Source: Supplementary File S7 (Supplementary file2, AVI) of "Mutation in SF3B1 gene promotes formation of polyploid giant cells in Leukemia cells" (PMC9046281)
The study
The authors use CRISPR/Cas9 to introduce the K700E hotspot mutation of the splicing factor gene SF3B1 into K562 cells, a human leukemia line that grows in suspension. They compare these with wild-type clones carrying a synonymous change, looking at cell size, DNA content, stress survival and cell behaviour.

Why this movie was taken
It follows live K700E mutant cells in culture. The cells sit in methylcellulose medium (MethoCult), which the authors use to restrict movement, in an automated incubator and plate-reader microscope (BioTek BioSpa and Cytation 5). The images are grey transmitted light; no fluorescent marker is visible. The paper gives one image every 30 min for 24 h, but this file has only 5 frames and is called a composite, so the real interval between frames is uncertain. There is no printed clock or scale bar. No drug treatment is stated for this movie.

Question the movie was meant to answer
How do individual mutant cells behave over time, and what, if anything, happens between neighbouring cells?

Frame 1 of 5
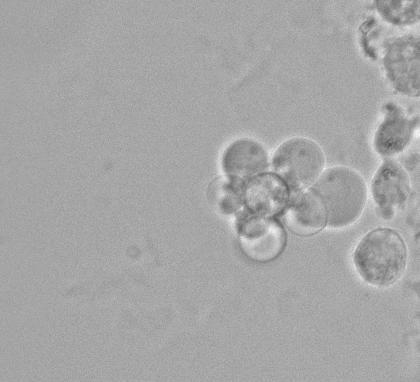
K562 cells are human leukemia cells of erythro-megakaryocytic character that normally grow as separate, rounded cells in suspension. These carry SF3B1 K700E, a change in the U2 snRNP protein that helps the spliceosome hold the branch point; in other work mutant cells use cryptic 3′ splice sites (PMC6344872), altering many transcripts at once. Methylcellulose hinders drifting, so neighbours stay together long enough to show whether they divide, die, fuse or engulf one another.

At the start, the cells are in clearly different states. The rounded cell beside the cluster has an intact outline and granular cytoplasm, as expected of a living K562 cell, while two cells above it bear small knobs, so their cortex is probably blebbing or protruding locally. The central cluster is unusual: smooth spheres, some with a single dark spot and two with a granular cap pushed to one side, surround a compact granular body smaller than a normal cell. One reading is ballooning, in which membrane lifts off the actin cortex of injured or dying cells and fills with fluid. Size limits this: the cluster covers about five times the area of the round cell, and its spheres together would hold roughly four times its volume. One ordinary cell could not supply that by blebbing unless it swelled greatly, so several cells, or one already giant cell, are more likely. Overlapping outlines cannot separate contact from fusion or one cell lying inside another, and one still frame cannot show whether the mutation caused this.

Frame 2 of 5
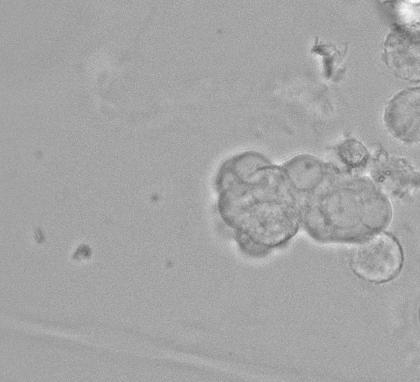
The central cluster has filled in and lengthened instead of falling apart, while covering almost the same area as before. The deep gaps between the spheres have closed, leaving two broad lobes indented on one side, where the round cell lies. Across the opposite side of that indentation sits a pale sphere with a dark spot, probably one of the earlier spheres and now about 30% narrower. The lobes differ: one is coarsely granular, the other paler with rounded outlines inside it. Several pale bulges lie roughly where spheres stood, as if the group had kept its arrangement while its members spread and pressed together.

This weakens my reading of simple terminal ballooning, since ruptured cells would not be expected to regain granular content and a tight contour. Several living cells may have flattened together and begun to enclose or fuse with one another. Bleb retraction is the alternative: a new actin and myosin cortex can draw an ordinary bleb back in one or two minutes (PMC4632591), so it could finish unseen between frames, but it does not by itself explain why the bulges stay in place. A change of focus could also alter the internal texture, so overlap is not excluded.

The intact rounded cell, unchanged in size, now touches the nearer, paler lobe. Where the knobby cells lay, a small compact cell sits beside ragged, vesicle-filled material, so at least one of them may have died and broken up, though the unknown interval prevents certain tracking.

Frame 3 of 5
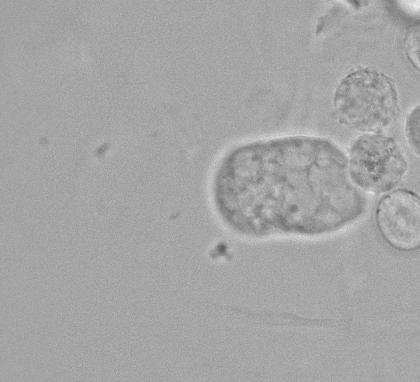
The two-lobed cluster now behaves as one unit: a single giant oval body with a smooth, continuous edge, in which the indentation is reduced to a shallow notch. It covers about four to five times the area of a round neighbour, but no more than the two lobes did together, so its size came from merging or tight compaction, or was there already, and not from growth. Curved boundaries persist inside, and one half remains coarsely granular while the other is paler, so any mixing of contents is incomplete. Fusion fits the shared outline; engulfment fits the internal compartments, which could be enclosed cells, vacuoles or several nuclei. One giant cell that has drawn its lobes back in would look the same, and a very tight aggregate is not excluded without membrane or nuclear labels.

The taut outline argues further against my first reading of terminal ballooning. A round, clear-edged cell lies just off the end of the giant; if it is the one that was touching before, contact did not lead to uptake. Its larger outline leaves that identity uncertain. One rough-edged granular cell presses against the giant and a second touches that cell from above; both are possibly injured, and their origin is uncertain.

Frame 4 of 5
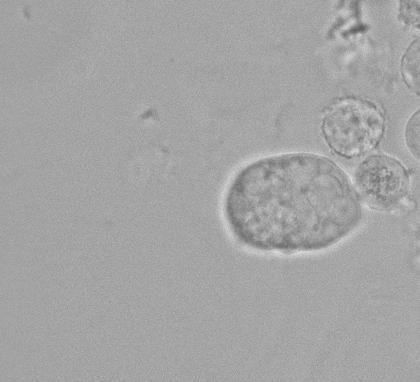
The giant body is rounding up: its long axis has shortened by about an eighth while its width has barely changed, and the notch is almost gone, leaving only a slight bump. Its projected area has fallen by about 15%, so it has either also rounded in depth or lost some volume. A continuous contractile actomyosin cortex, pulling like surface tension, would probably do this after two cells merge or after a giant cell withdraws its lobes. A tightly adherent aggregate can round up too, so the shape does not decide between them.

Inside, the branching partitions have given way to a fine line and a broad, pale, rounded compartment near the cell-contact end, while granules still crowd the opposite half. That difference in texture is about as strong as in the previous frame, so the shared outline has not brought visible mixing of contents. The compartment could be an enclosed cell, vacuole or large nucleus, and focus affects which boundaries show.

The granular neighbour still presses against the giant without visibly entering it. The other rough-edged cell has moved closer and now lies almost against the giant's shoulder, with a clearer contour that makes my suggestion of injury less certain. The round cell is no longer beside them; because the giant has become smaller in outline, drift is more likely than uptake.

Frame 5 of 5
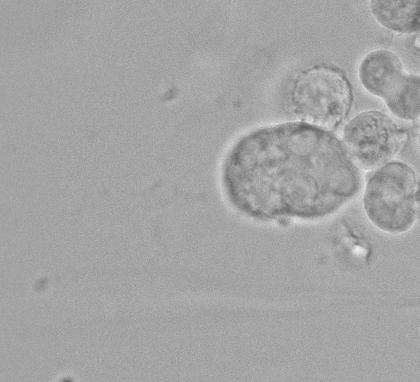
The giant body survives as a single unit, but its rounding has stalled: length, width and area are nearly unchanged, so cortical tension is probably balanced by cortical stiffness or bulky contents. A small knob now projects close to where the notch used to be, perhaps a local bleb or a remnant of the junction.

Inside, at least three pale, rounded compartments stand out, one capped by a dark curved rim at the contact end, and the far half is still the more granular. The contents therefore remain partitioned, although focus may have hidden some of these boundaries before. Several nuclei would fit fusion or failed division, while enclosed cells or vacuoles would fit engulfment; a nuclear stain is needed to decide.

The upper rough-edged cell now touches or overlaps the giant, and the granular neighbour stays beside it, neither visibly entering. A round cell again lies just off the tip of the giant, where one had disappeared from view. It may be the same cell drifting back or another one; either way, cells come and go here without being taken up in view. Nearby, a two-lobed pair could be finishing cytokinesis or beginning to join; two separate cells lay near that edge one frame earlier, so joining or overlap is as possible as division. The sequence supports a lasting giant, made either by cells merging or by one large cell recovering its shape, but without wild-type cells it cannot assign the cause to K700E.

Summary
K562 leukemia cells normally live as separate spheres, each rounded by an actomyosin cortex that resists internal pressure. Times are given by frame, because the real interval is unknown. In frame 1, a cluster of smooth spheres surrounds a granular body, either as large membrane blisters or as swollen cells. By frame 2 the gaps have filled, leaving one granular and one paler lobe, and by frame 3 the cluster is a single giant oval with a continuous edge. Across these three frames its area stays nearly constant, at about five times that of the round cell beside the cluster. In frame 4 the giant shortens by about an eighth and loses about 15% of its outline area, as expected if cortical tension rounds it up, then it holds its shape in frame 5 with rounded compartments still inside.

Terminal ballooning of a dying cell fits the later frames poorly. Two readings remain: several cells merged, or one already giant cell blebbed violently, perhaps while trying to divide, and then drew its lobes back together. Neighbours touch the giant, but none visibly enters it.

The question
The movie answers this partly. Frames 1 to 3 show that a many-lobed group of mutant cells, or one giant blebbing cell, becomes a single smooth-edged body, and frames 3 to 5 show that it persists. Close contact between neighbours is clear in frames 2 to 5, though overlap in depth could mimic some of it. Fusion is plausible, but the moment when membranes join is not seen. Engulfment, tight aggregation and failed cytokinesis remain possible. Contact need not lead to uptake: the round cell touching a lobe in frame 2 is probably the separate one in frame 3. A round cell is missing from that place in frame 4 and one lies there again in frame 5. With one group and no wild-type cells, the movie cannot attribute this to K700E.

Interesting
First, the giant covers roughly four times the area of a typical round neighbour, so two ordinary cells would probably not suffice. The constant area from frame 1 means that this material was already in the cluster at the start, as several cells or as one polyploid cell. I am fairly sure of the area, less of the volume. Mixed cultures carrying two nuclear colours, imaged in three dimensions, would separate fusion from failed division.

Second, the smooth spheres of frame 1 give way to broad lobes in frame 2, yet several pale bulges remain roughly where spheres stood. This fits cells pressing together in place better than blisters withdrawing into one core. My confidence is low, because focus and the time gap hide continuity. Frequent imaging with an actin reporter, a membrane marker and a viability dye would test it.

Third, the contents stay unequal: from frame 2 to frame 5 one half is coarsely granular and the other paler, with distinct compartments in frame 5. A shared outline has therefore not mixed the contents, suggesting several nuclei, vacuoles or enclosed cells. I am confident that there are compartments, but not of what they are. DNA, nuclear-envelope and plasma-membrane labels would identify them, and wild-type clones should be scored alongside.

